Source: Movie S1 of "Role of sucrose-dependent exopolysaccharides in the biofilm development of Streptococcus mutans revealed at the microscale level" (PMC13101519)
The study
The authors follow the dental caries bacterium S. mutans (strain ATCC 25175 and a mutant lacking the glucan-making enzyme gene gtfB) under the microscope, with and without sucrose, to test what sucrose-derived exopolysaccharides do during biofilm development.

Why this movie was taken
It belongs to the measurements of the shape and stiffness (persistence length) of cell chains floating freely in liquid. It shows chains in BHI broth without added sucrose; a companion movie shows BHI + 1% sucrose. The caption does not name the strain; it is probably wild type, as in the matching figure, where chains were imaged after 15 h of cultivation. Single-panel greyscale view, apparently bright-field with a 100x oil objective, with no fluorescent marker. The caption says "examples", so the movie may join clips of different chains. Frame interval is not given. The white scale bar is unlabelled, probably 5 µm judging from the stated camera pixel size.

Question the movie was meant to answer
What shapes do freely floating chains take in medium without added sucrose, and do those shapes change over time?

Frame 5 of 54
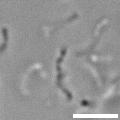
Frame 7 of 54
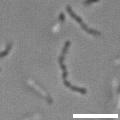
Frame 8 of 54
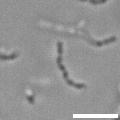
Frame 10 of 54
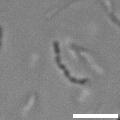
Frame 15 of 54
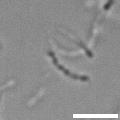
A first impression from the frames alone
The chain has a remembered curved shape that returns after it looks flattened. The C outline is lost in frame 31 and back in frame 32, and again returns by frame 40 after the flattened view noted just before, with corners at the same places and in the same sense. A thermally bent straight chain has no reason to return to one shape. Inference: septa may be set at angles by uneven wall splitting. A persistence-length analysis that assumes a straight resting shape would mix built-in curvature with flexibility and make the chain seem softer than it is.

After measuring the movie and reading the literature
Bacterial chain keeps a built-in bent shape
One chain of tooth-decay bacteria kept the same two corners, bent the same way, for over four minutes, so reading all its bends as random wobble makes this chain look several times floppier than it is.

Two things are not settled: whether the chain rolls or truly unbends when it looks flat, and why its junctions are angled.

What is seen is firm for one chain. In Movie S1 a Streptococcus mutans chain stays in view for 54 frames, 5 s apart. Traced in each, it has corners about 2.2 and 4.4 µm from its upper end, near gaps between cells. The upper bends one way in 53 of 54 frames, the lower the same way in 47 of 48 over a fixed stretch. The first half's curvature pattern predicts the second's (r=0.90). The outline fades in frame 31 and is back in 32; likewise 39 and 40.

The flattened views suggest tilting: the chain looks shorter and the region round its lower tip brightens, out of focus. A rigid shape rolled in space fits 44 held-out frames to 0.42 px. But a flat chain that hinges at its corners fits equally well (0.44 px; rolling wins 24 of 44), and the fixed-stretch lower bend does not follow visible length. I put rolling as main cause at about 55%. Under both readings the resting shape is bent.

The chain is not free: it pivots about one place, at the upper corner, which might be set by that hold. The lower corner lies about 2.2 µm beyond. In Movie S2 one tumbling chain with sucrose mostly shows a similar bend, but about 4 of 20 views are nearly straight and the test fails if only 5-6 views are independent.

For stiffness, 3 µm stretches, the length the paper used, give 6-13.5 µm if all bending is counted as thermal. With the chain's mean shape removed they give 31-183 µm, and the intervals do not overlap in any of six stretches. A simulated straight chain shows no such change.

The paper fitted stills of many chains with a straight-chain model and read the sucrose difference, 4.0 against 7.1 µm, as stiffening. Built-in bends could contribute; one chain per condition cannot say how much. The principle is known from cyanobacteria and collagen; the streptococcal case was not found in the open literature searched.

Uneven septum splitting is untested here. In pneumococcus it was seen without DivIVA but not in early wild-type sites. Following many free chains in three dimensions, with wall labelling, would decide.

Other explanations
Straight chain bent thermally (under 3%): needs mixed senses; 53/54 and 47/48 agree, simulation maximum 74%.
Shape imposed by being held at a surface (about 10% for the whole shape; open for the upper corner). For: the chain pivots near (58,63) px, nearest-point rms 2.1 px against 5.2 (centroid) and 6.5 (bounding box); the pivot lies 2.29±0.35 µm from the upper end, at the upper corner. Against: the lower corner, about 2.2 µm further on, keeps its sense, and the unheld Movie S2 chain (centroid rms 26 px) has similar views, though that evidence is moderate.
Bent chain that really flexes and returns (about 40% as main cause of the flattened views): hinge model fits equally well, 20 of 44 frames better. It still has a bent resting shape.
Crop following the chain instead of attachment (about 10%): centroid or box tracking excluded; tracking of one point is not. Background pattern r=0.53 may be compression. Orientation stayed within about 103° where a free rod should turn about 31° per 5 s. The shape result stands either way.
Joined clips of different chains: not for the central chain, whose curvature pattern continues through all frames.
Tracing error: adds variance, so it lowers the subtracted value, except that smoothing raises it about 19% (simulation).

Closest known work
Nearest opened: PMC9326267, filamentous cyanobacteria: includes intrinsic curvature and says persistence length from their shapes is not thermal. Left as new: one streptococcal chain followed in time, with mean shape separated from variation.
PMC3989245 (opened), the software used: cosine correlation, end-to-end and bending-mode fits; no resting curvature in the passages seen; cytoskeletal filaments.
PMC13463538 (opened), collagen: curvature sets the mean angle, persistence length the variance; the same idea in adsorbed molecules.
PMC11481917 (opened), pneumococcus: Y-like asymmetric wall patterns in 10% of early sites without DivIVA, never in early wild-type sites; bears on the proposed cause, not on chain shape.
PMC2200075 (Gittes 1993): not available; remembered only.
In search lists only, unopened: PMC11084685, PMC3919539. No streptococcal resting-bend measurement found; openly available papers only.

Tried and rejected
Rolling as the sole account of flattening: withdrawn after the hinge model tied (24 of 44) and the fixed-stretch lower bend showed no link with visible length. Hinge angles themselves were unstable (lower SD 226°), so only residuals are used.
Earlier claim of 73 µm or more after subtraction: withdrawn; the upper 3 µm gives about 31 µm. The 170 and 310 µm values used views selected for length (n=32 and 10).
Half-normal p=0.0004 for Movie S2 assumes independent frames; weakened in a check. Its subtracted 258 µm against 47 µm (ratio 5.4; alignment alone 2.4, 99th percentile 4.0) is from 19 views.
First tip-brightness measure null; the second searched around the tip and left out seven frames with close neighbours. Background test ambiguous. Quadratic bend estimate in Movie S2 gave larger angles and was replaced. Passing chains in Movie S1 could not be followed. Bends rise slightly between halves (22.6 to 28.0°, 42.3 to 46.1°), cause not pursued.

